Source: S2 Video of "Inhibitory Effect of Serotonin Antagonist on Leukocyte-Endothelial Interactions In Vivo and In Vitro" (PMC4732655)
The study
The authors feed male C57BL/6 mice normal chow or a high-fat diet (20% fat, 1.25% cholesterol) with 30% fructose in the drinking water (HFFD) for 4 weeks, with daily intraperitoneal injections of vehicle or of sarpogrelate, a serotonin 5-HT2A receptor antagonist. They then examine how leukocytes interact with the artery wall, and use cultured human cells for related tests.

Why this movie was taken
It is the HFFD + vehicle example of three intravital movies; the others are normal chow and HFFD + sarpogrelate. It shows the femoral artery of a living, anaesthetised, ventilated mouse through an epifluorescence microscope and CCD camera. Single greyscale panel; the bright signal is rhodamine 6G, used to label leukocytes. In the paper, cells still for at least 3 s count as adherent, and cells passing a line across the vessel count as rolling. Movies were recorded at 5 frames per second; this file has 50 frames, but whether it keeps that rate is not stated. No clock or scale bar is printed.

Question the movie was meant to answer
How do labelled leukocytes behave in the femoral artery of an HFFD-fed, vehicle-treated mouse, and how many roll or adhere?

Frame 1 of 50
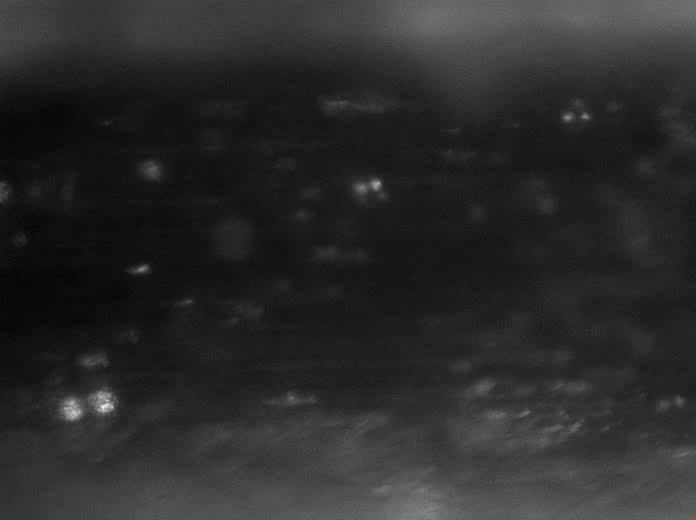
The femoral artery carries fast, pulsatile blood between walls lined by endothelium, and leukocytes normally sweep past with little lasting contact because arterial shear is high. When endothelium is activated, as known from other vessels, selectins such as P-selectin catch leukocytes in brief bonds, so they roll, and integrins binding ICAM-1 or VCAM-1 can then arrest them. A high-fat, high-fructose diet may push the artery toward this state. Serotonin, released largely by platelets, could add to it through 5-HT2A receptors, which sarpogrelate blocks. This vehicle-treated mouse shows the diet's effect with that pathway left open.

Leukocytes already populate this segment: the lumen runs as a dim band between hazier wall tissue, with many labelled bodies scattered across it. Two large, round cells sit side by side near one wall, their grainy signal fitting rhodamine 6G gathered in mitochondria. Other bodies are compact or paired, and some are fainter, probably lying on wall out of focus. A few are drawn out along the vessel, which could mean movement during the exposure or cells flattened on the endothelium; the smallest may be platelets, which this dye also stains. One frame cannot separate rolling from adherent cells, since adhesion here requires at least 3 s of stillness.

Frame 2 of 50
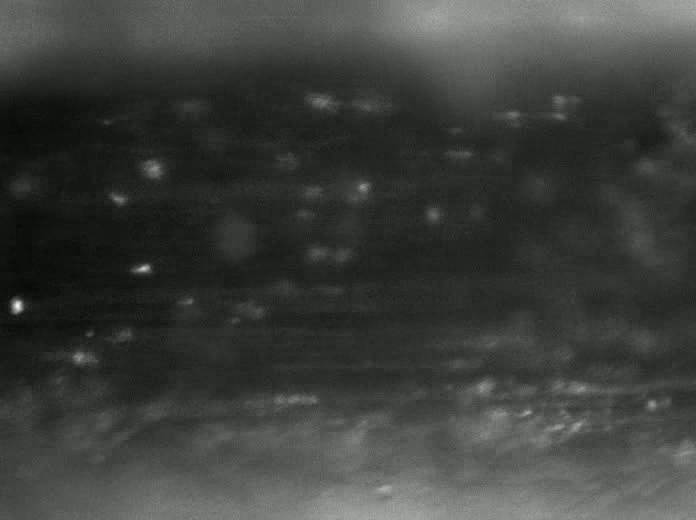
The artery now shows two behaviours: some leukocytes are held on the wall while others are carried along by the blood. The two large, grainy cells near the wall have gone, so they were not firmly adherent. Their sharp outlines in the first frame suggest slow movement, perhaps rolling on short-lived selectin bonds, but without intermediate frames rolling cannot be told from free passage. Neighbouring cells stayed in place, so a shift of the whole vessel is an unlikely explanation. Compact cells have also appeared at new sites in the lumen, including one very bright one, but none can be matched to the departed pair.

Many other bodies, including the cluster along the wall, held position. Several of these are elongated along the vessel and kept that shape, which favours cells spread on the endothelium over motion blur, probably through integrin binding. This interval, 0.2 s if the recording rate was kept, is too short to call them adherent.

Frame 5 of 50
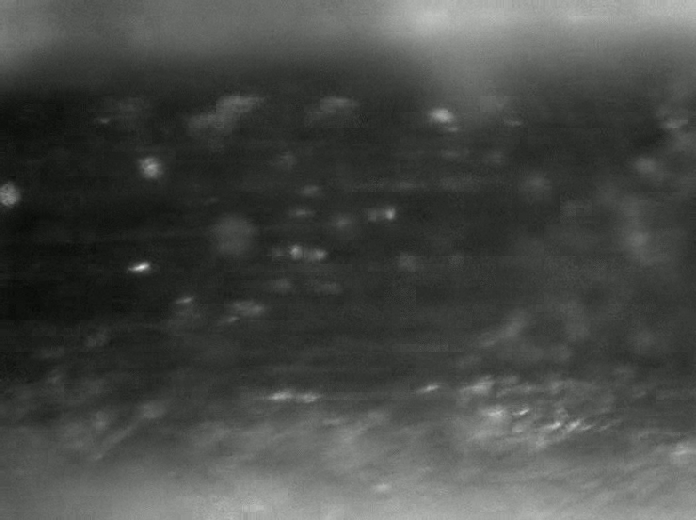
Several leukocytes are now rolling, because they can be followed from one position to the next, all in the same direction along the vessel, and one of them is braked almost to a stop. This cell, close to the upper wall, takes steps of several cell widths, then in two frames slows to under half a cell width per frame. New bonds with the endothelium would stop a cell this fast, probably selectins first and then integrins. In mid-lumen a bright, grainy cell does the opposite: its uneven steps end in a large one to the edge of the field, while a nearby pair only creeps and a loose file advances near the upper wall. Typical steps would be tens to a few hundred micrometres per second at 5 frames per second, far slower than free arterial flow, so the wall must be holding these cells back. Pulsatile flow and frame blending could add to the unevenness. This refines the previous note: some cells I described as carried by the blood are probably rolling.

Other cells, including a round one, a flattened one and the wall cluster, stay put. About 0.6 to 0.8 s of stillness is compatible with integrin arrest but still short of the 3 s criterion.

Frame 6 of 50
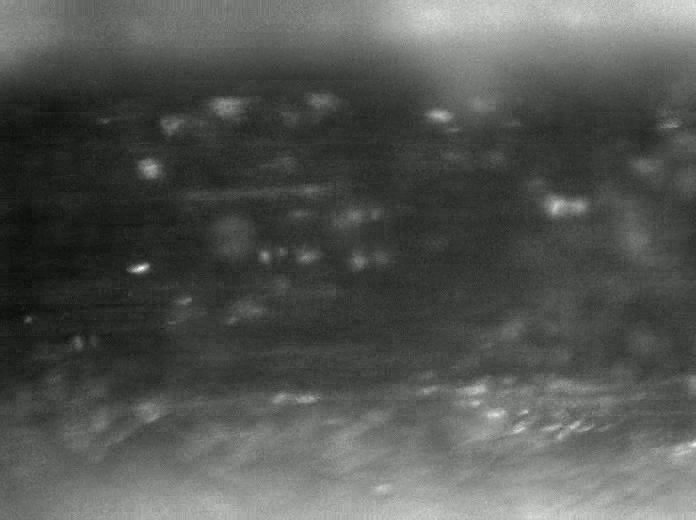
Rolling and arrest continue together on this wall as a new leukocyte, or a touching pair, enters mid-lumen from upstream. No cell of that brightness was there one frame earlier, so it either flowed in and was slowed by the wall or is still passing. The grainy cell that had reached the downstream edge is gone, as its direction predicted. Near the upper wall the file creeps on by a cell width or so, consistent with selectin bonds braking it. A long faint streak in mid-lumen probably marks a faster cell smeared during exposure.

Several moving bodies look double while the still, bright ones look single, so some "pairs", including the creeping pair I described earlier, may be one cell recorded twice through frame blending.

The round cell, the flattened one and most of the wall cluster hold position despite passing flow, probably through integrins, though total stillness is only about 0.8 s.

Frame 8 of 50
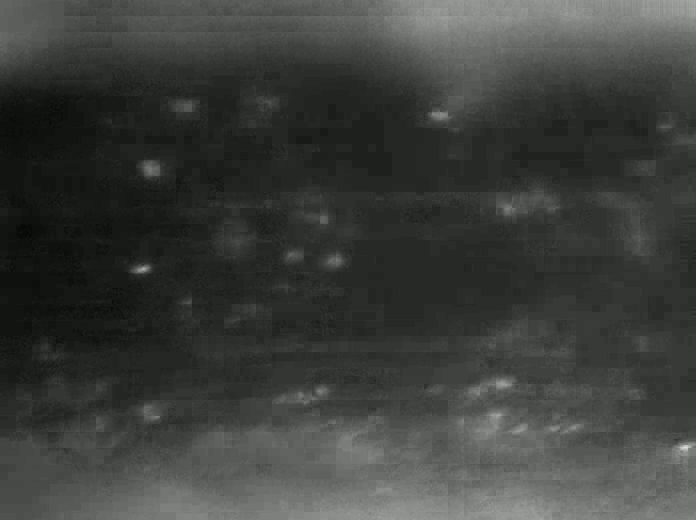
Leukocytes are rolling at clearly different speeds on the same wall, and another one is caught beside the lower-wall cluster. That cell arrives as a bright round body and is held against the cluster one frame later, after a step of about two cell widths. The wall there therefore both retains cells and, as others roll by, lets them pass. In mid-lumen the two neighbouring cells advance by less than a cell width per frame, while the upper file and the bright newcomer move farther, with their largest step at the end. Because all cells share the same flow, the spread suggests that bond number or contact with endothelium differs between cells, though local shear probably differs too. The late jump shared by the faster cells could reflect a pulse of flow or a dropped frame rather than simultaneous bond rupture.

The bright newcomer became one compact body before smearing again, so it was probably a single cell recorded twice, not a touching pair.

The round cell, the flattened one and the recently braked cell beside the upper wall stay put, about 1.4 s for the longest-followed, consistent with integrin arrest but not yet adhesion. Compression blurs the cluster here, so its lost detail is not detachment.

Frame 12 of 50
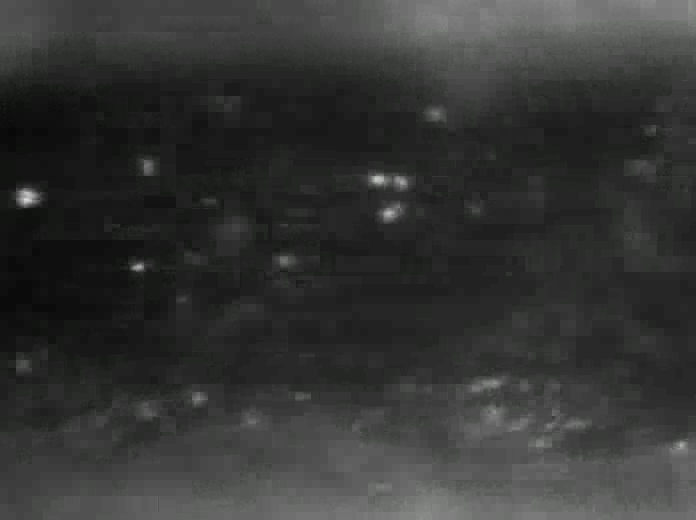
Leukocytes keep rolling at distinct speeds, and a second bright one now rolls beside the mid-lumen cell followed earlier. No equally bright cell was visible just upstream a frame before, so it was probably caught from the blood, possibly with help from the leukocyte already rolling there, although entry into focus is also possible. The two advance together by roughly a cell width or more per frame, while the slow cell nearby covers less than half that. Sharing a lumen but not a speed again points to differences in bonding or local shear. The slow cell's leading partner fades from view, through detachment or loss of focus.

Long streaks in two frames probably mark cells in fast flow, a contrast that supports wall braking of the compact ones. Another cell rolls along the lower wall, and a bright one appears abruptly near the downstream edge with no clear track.

The round, flattened and upper-wall cells and much of the cluster hold on, the longest-followed for about 2 s, so integrin arrest is more likely but the 3 s criterion is unmet.

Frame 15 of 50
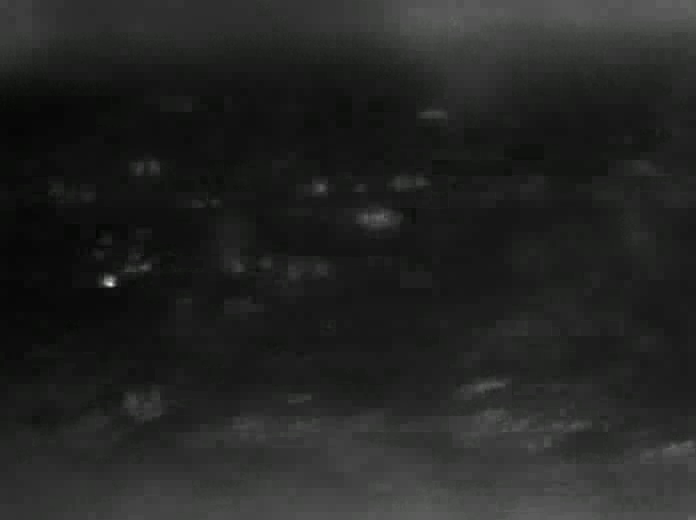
Leukocytes and small dye-labelled bodies keep meeting this wall, and several now gather around the flattened cell that has been holding still. Compact bodies reach it from upstream within a frame or two. Most then fade or leave, but one bright body pauses just downstream for the last two frames. A held leukocyte may be catching passing cells through L-selectin and PSGL-1, as known from other vessels, or the wall here may be stickier. Some of these bodies are small enough to be platelets.

The leading mid-lumen cell has just braked hard: its steps of one to two cell widths or more shrink to little or nothing for a frame, then to about half a width. The cell rolling beside it and the slow one appear to step farther at the end. Braking in one cell while its neighbours advance points to its own bonds and not only to shared flow. Another leukocyte advances along the lower wall, and the bright cell leaves downstream.

The round and upper-wall cells double or stretch lengthwise at the end, so vessel motion or frame blending can mimic elongation. The round and flattened cells have kept their sites for about 2.8 s, still short of the adhesion criterion, and the upper-wall cell for about 2 s since it was braked.

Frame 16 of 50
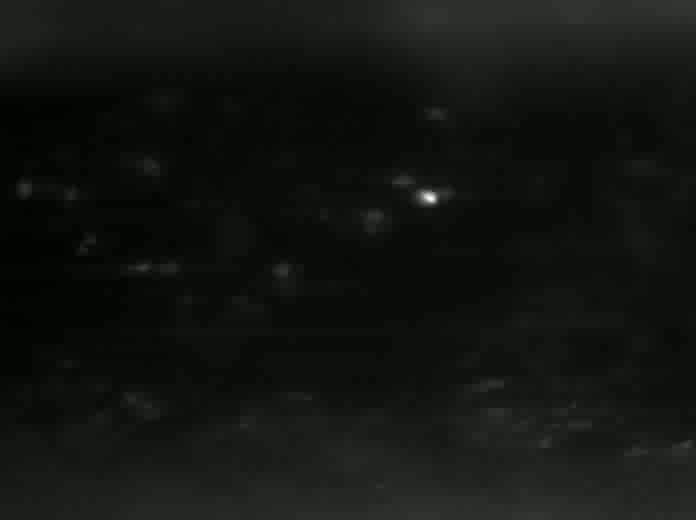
The wall catches leukocytes only briefly at some sites. The bright body that had paused beside the flattened cell is gone, so its hold lasted only a few tenths of a second, as expected of selectin bonds that break before integrins engage. The flattened cell stays, now with a dimmer body just upstream, so this spot keeps meeting new arrivals. That fits capture by a held leukocyte or a stickier patch of endothelium.

A very bright leukocyte appears in mid-lumen with no equal there a frame earlier. It probably arrived with the blood, but one frame cannot show whether the wall has slowed it. Just downstream of it lies a dimmer cell, probably the leading mid-lumen roller that has been slowing.

The round cell is compact again at its site, supporting motion or frame blending as the cause of its doubling. It, the flattened cell and much of the cluster have held for about 3 s, at the adhesion threshold if the recording rate was kept. The upper-wall cell, braked later, has held for about 2.2 s. The whole field dimmed, so lost faint bodies need not have detached.

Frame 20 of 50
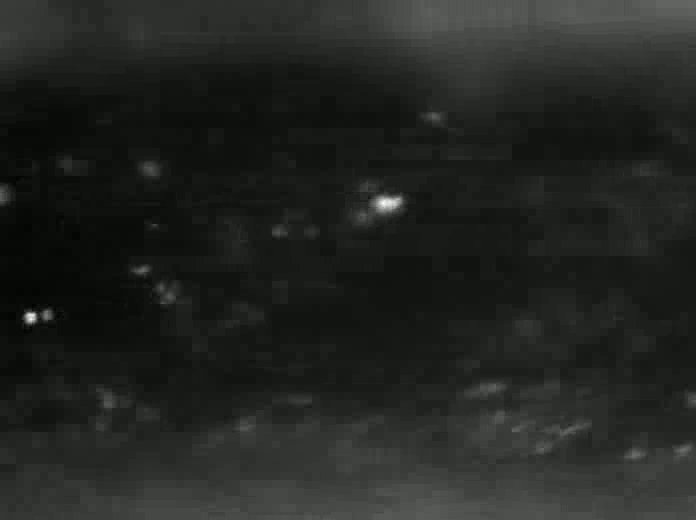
Several leukocytes now pass the study's adhesion threshold, provided the file keeps the 5 frames per second recording rate. The round and flattened cells and part of the lower-wall cluster have stayed put for about 3.8 s. Blood flow has not dislodged them, so integrin bonds to ICAM-1 or VCAM-1 are the likely anchor, though neither is labelled; in femoral arteries of fat-fed ApoE-deficient mice, blocking VCAM-1 removed most recruitment (PMC3591208). The upper-wall cell is borderline: in its 3 s since braking it has crept downstream by about half a cell width.

The very bright leukocyte in mid-lumen is rolling, which settles what frame 16 left open. It starts almost still, then moves roughly one cell width per frame, slow enough to need many bonds. Just ahead of it, the dimmer mid-lumen cell has almost stopped over the last three frames, so a roller is probably turning into an arrested cell there. Another body that lay beside that cell goes on downstream in larger steps.

Farther downstream, a small bright pair, or one body recorded twice, appears abruptly as a streak and then only creeps. The wall has apparently braked it within a few tenths of a second.

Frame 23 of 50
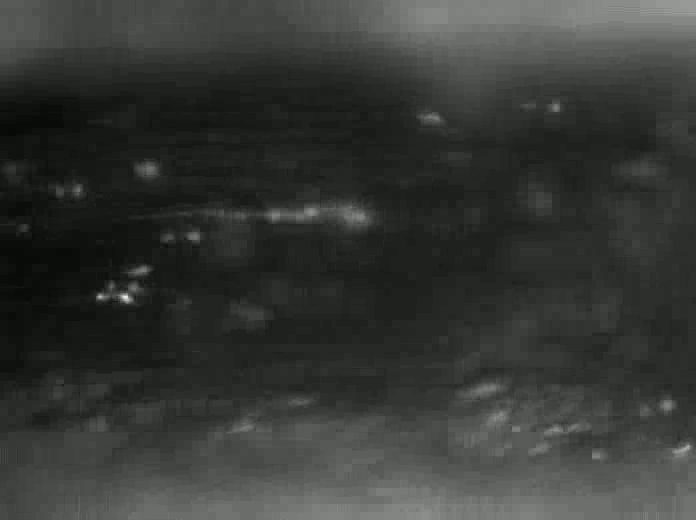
The very bright rolling leukocyte has probably lost its hold on the wall. It crept, slowing, for two frames, overlapping the dimmer cell that had stopped just ahead of it. In this frame its compact body gives way to a long smear running downstream, and what remains is dimmer and lies more than half a cell width to the side, where the stopped cell was. Broken selectin bonds letting the flow carry the bright cell off would produce this, and the brighter knots in the smear may be brief re-catches. A second, faster cell crossing the same spot could contribute, since thin streaks of probable free-flowing cells passed nearby just before.

Release is not confined to this cell. The slow mid-lumen cell stalls and then takes a long step, the two bodies beside the flattened cell pause and then both step on, and a small body on the lower wall moves on after slowing. A shared surge fits pulsatile shear, though uneven frame timing remains possible.

The small pair that had been braked rolls out of the field, so braking did not become arrest. The round and flattened cells stay arrested at about 4.4 s, withstanding the flow that moves the rollers, while the upper-wall cell creeps very slowly.

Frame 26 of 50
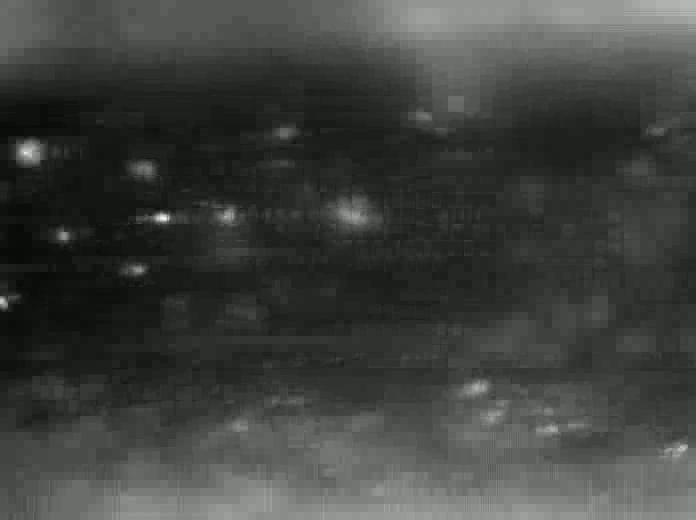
A dimmer mid-lumen leukocyte is now arrested, while the very bright one has probably been caught again farther downstream. A compact double body appears along the path of the smear one frame after it and then creeps downstream by about one cell width per frame, as a released cell would if new selectin bonds slowed it. At the upstream end of the former smear a cell stays in place in every frame, where the dimmer roller had come to rest. Its brightness varies as other bodies overlap it, so the opposite assignment, with the bright cell staying and a second cell streaking past, cannot be excluded. Either way, one cell stops and another rolls on along almost the same lane.

The bright bodies beside the flattened cell leave together, moving downstream while the flattened cell stays, so meeting at this site need not lead to arrest. The slow mid-lumen roller keeps taking uneven steps of two to four cell widths, so its bonds hold only intermittently. Another very bright round cell appears abruptly near the downstream edge, still unclassifiable.

The round and flattened cells remain arrested at about 5 s, if the recording rate was kept, as does much of the lower-wall cluster. The upper-wall cell is still creeping.

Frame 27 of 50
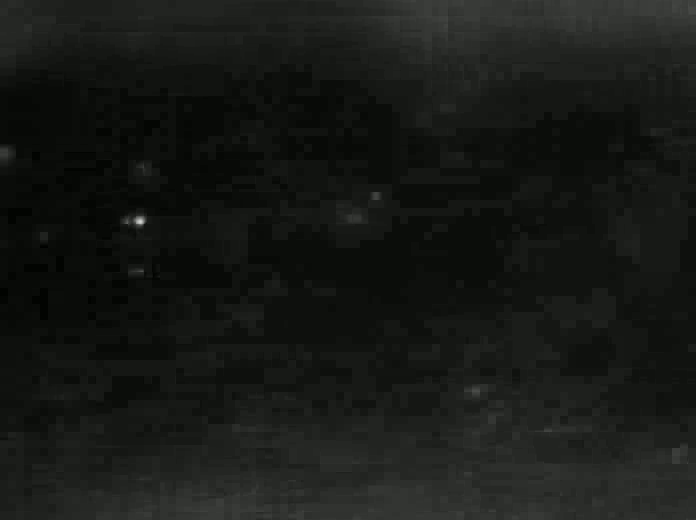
Rolling continues at the downstream end of this segment while neighbouring leukocytes hold their places. The very bright round cell, unclassifiable one frame ago, moves about a cell width to the edge of the field. That slow step makes rolling likely, though it is only one step. A compact mid-lumen body that arrived one frame ago, now double, and a smaller one beside it move a similar distance, while the round and flattened cells on either side of them stay put. The vessel as a whole has therefore not shifted, and attachment probably differs from cell to cell, with selectin bonds slowing the movers. The round and flattened cells have now held for about 5.2 s if the recording rate was kept.

The arrested mid-lumen leukocyte keeps a faint signal at its site, with a small body now just upstream, and one lower-wall cluster cell also remains. The whole field, wall tissue included, darkens abruptly, so this is an imaging change. The upper-wall cell and other faint bodies that vanish cannot be counted as detached.

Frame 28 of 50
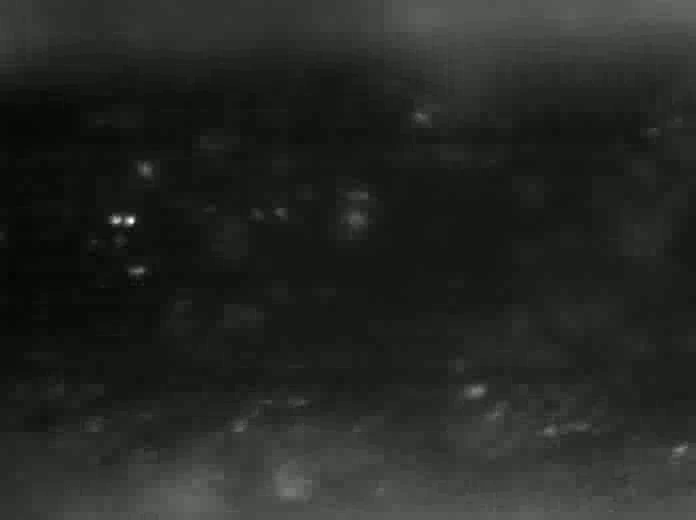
Held leukocytes survived the dark frame: the round, flattened and arrested mid-lumen cells, and part of the lower-wall cluster, are at their sites as tissue brightness returns, so losses there were optical and not detachment. The round and flattened cells have held for about 5.4 s, if the recording rate was kept, consistent with integrin anchorage. The upper-wall cell also reappears, but a little farther downstream. It has crept by about one cell width since it was braked, so it behaves more like a very slow roller than a firmly anchored cell.

Rolling continues between the held cells. The double mid-lumen body creeps downstream by under a cell width while the round and flattened cells on either side stay put, so its own bonds, probably selectins, are yielding, and the vessel is not shifting. Its two spots are now nearly equal, so one cell recorded twice and two touching cells both remain possible. The small body beside it also moves on. Close to the arrested mid-lumen cell, the small body upstream draws level and passes beside it without visibly moving it. The very bright round cell has left downstream, supporting rolling over arrest. A faint small pair appears between these groups, but the previous darkness could have hidden it, so new capture cannot be claimed.

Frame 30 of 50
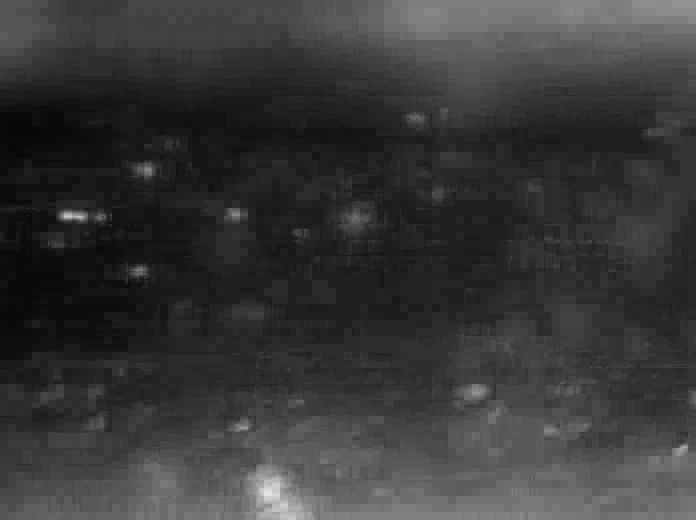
Each rolling leukocyte now changes speed independently. The double mid-lumen body lengthens its steps downstream, while the faint small pair behind it shortens its own and sharpens into one compact body. A pulse of flow common to both cannot alone explain opposite changes, so the first cell is probably losing selectin bonds as the second gains them, although local shear may differ. In both, the trailing spot falls where the leading spot was one frame earlier. This favours one cell recorded twice through frame blending, so the touching-cell option in my last note now looks unlikely. The pair's steady rolling also shows it is in wall contact, though not when it was caught.

The round and flattened cells keep their places on either side as the roller leaves, about 5.8 s if the recording rate was kept, and the arrested mid-lumen leukocyte remains after the small body beside it is lost from its site. The lower-wall cluster largely holds. The upper-wall cell slides downstream by a fraction of a cell width in each frame, faster than before, so its bonds are probably giving way. New faint bodies coincide with overall brightening, so they are not clear captures.

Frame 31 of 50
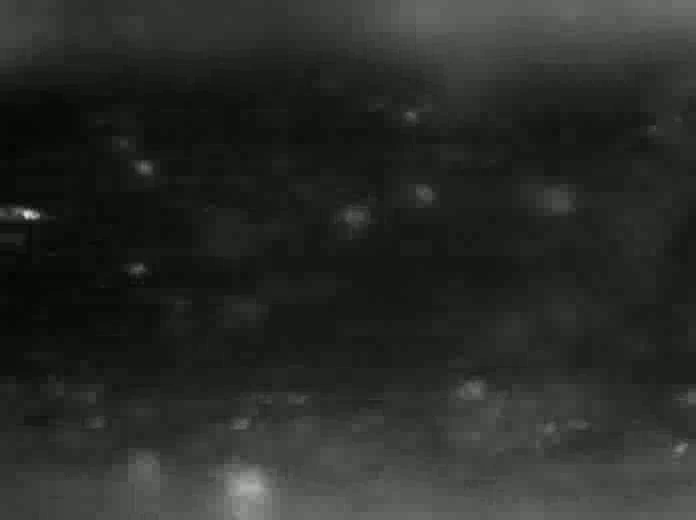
One rolling leukocyte has probably lost its grip on the wall just after slowing. The compact body that had shortened its steps behind the double mid-lumen roller is gone from its site. The field has dimmed, but the similarly bright round and flattened cells bordering that path remain visible, so dimming alone cannot explain the loss. Failed selectin bonds would let flow carry it away; leaving focus is also possible. My suggestion that this cell was gaining bonds now looks weaker, or the gain was brief.

The double roller most likely reaches the downstream edge, appearing as a bright body with a tail running out of the field. Its step is two to three cell widths, continuing its acceleration.

Upstream, a large round cell appears abruptly beyond the arrested mid-lumen leukocyte. Whether the wall has caught it cannot be judged yet. A smaller body between them advances about a cell width, as a slow roller would, though a new arrival is possible.

The round, flattened and arrested mid-lumen cells and much of the cluster hold, the first two for about 6 s if the recording rate was kept. The upper-wall cell continues its slow slide.

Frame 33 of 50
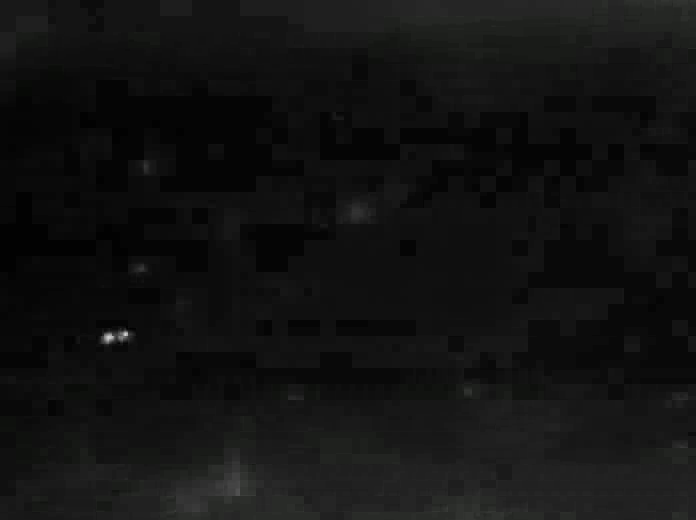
The wall is probably braking another fast leukocyte. A long faint streak first runs down the lower mid-lumen, then a bright double body sits just beyond its downstream end, much as one cell recorded twice would look. New selectin bonds could slow a cell this quickly, but slow rolling after capture is not yet shown, and a brighter cell appearing upstream in nearly the same lane could be the source instead.

Before the field darkens, the large round cell left open in my last note moves about a cell width downstream and the smaller body ahead of it a similar distance, so both are probably rolling. The double roller leaves downstream. The upper-wall cell slips another half cell width, and in the dark frame a faint body lies several cell widths farther down the same lane. The cell has probably broken free and been caught again, though a second cell cannot be excluded.

The arrested mid-lumen leukocyte, now about 3 s at its site, the round and flattened cells and two lower-wall cells keep their places, consistent with firm attachment. The wall tissue darkens too, so other missing cells cannot be called detached.

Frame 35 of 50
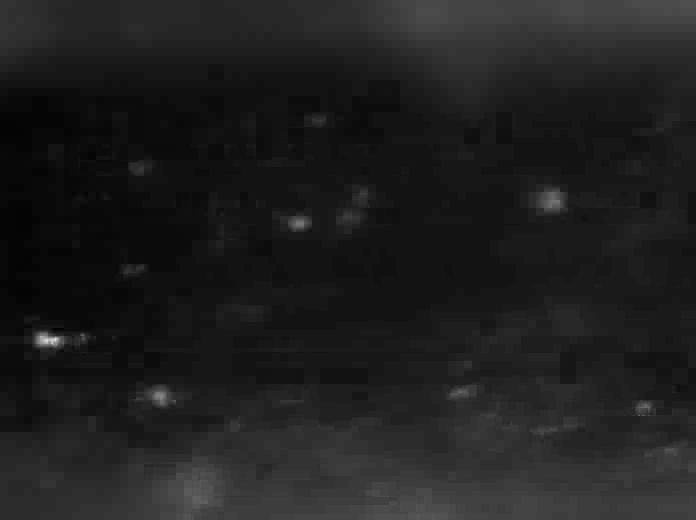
The leukocyte that seemed newly braked in my last note is now shown to roll, but its hold is weakening. Each time, its trailing spot falls where its leading spot was one frame earlier, so this is one cell recorded twice. Its steps lengthen from about two to nearly three cell widths as it nears the downstream edge, as expected if selectin bonds are failing or shear is rising.

A lower-wall leukocyte also rolls, about one cell width per frame, and another body advances from beside the arrested mid-lumen cell, which stays behind. The round and flattened cells and a lower-wall cell hold still, then shift together by less than half a cell width. That shared shift suggests vessel motion, with integrin anchorage intact; similar small sways recur about every three frames, as breathing of a ventilated animal could cause. The body in the upper-wall lane advances in short steps beyond this sway, so it is now rolling.

Bright cells appear upstream in mid-lumen and near the lower wall. Recovering brightness may have revealed them, so capture remains unproven.

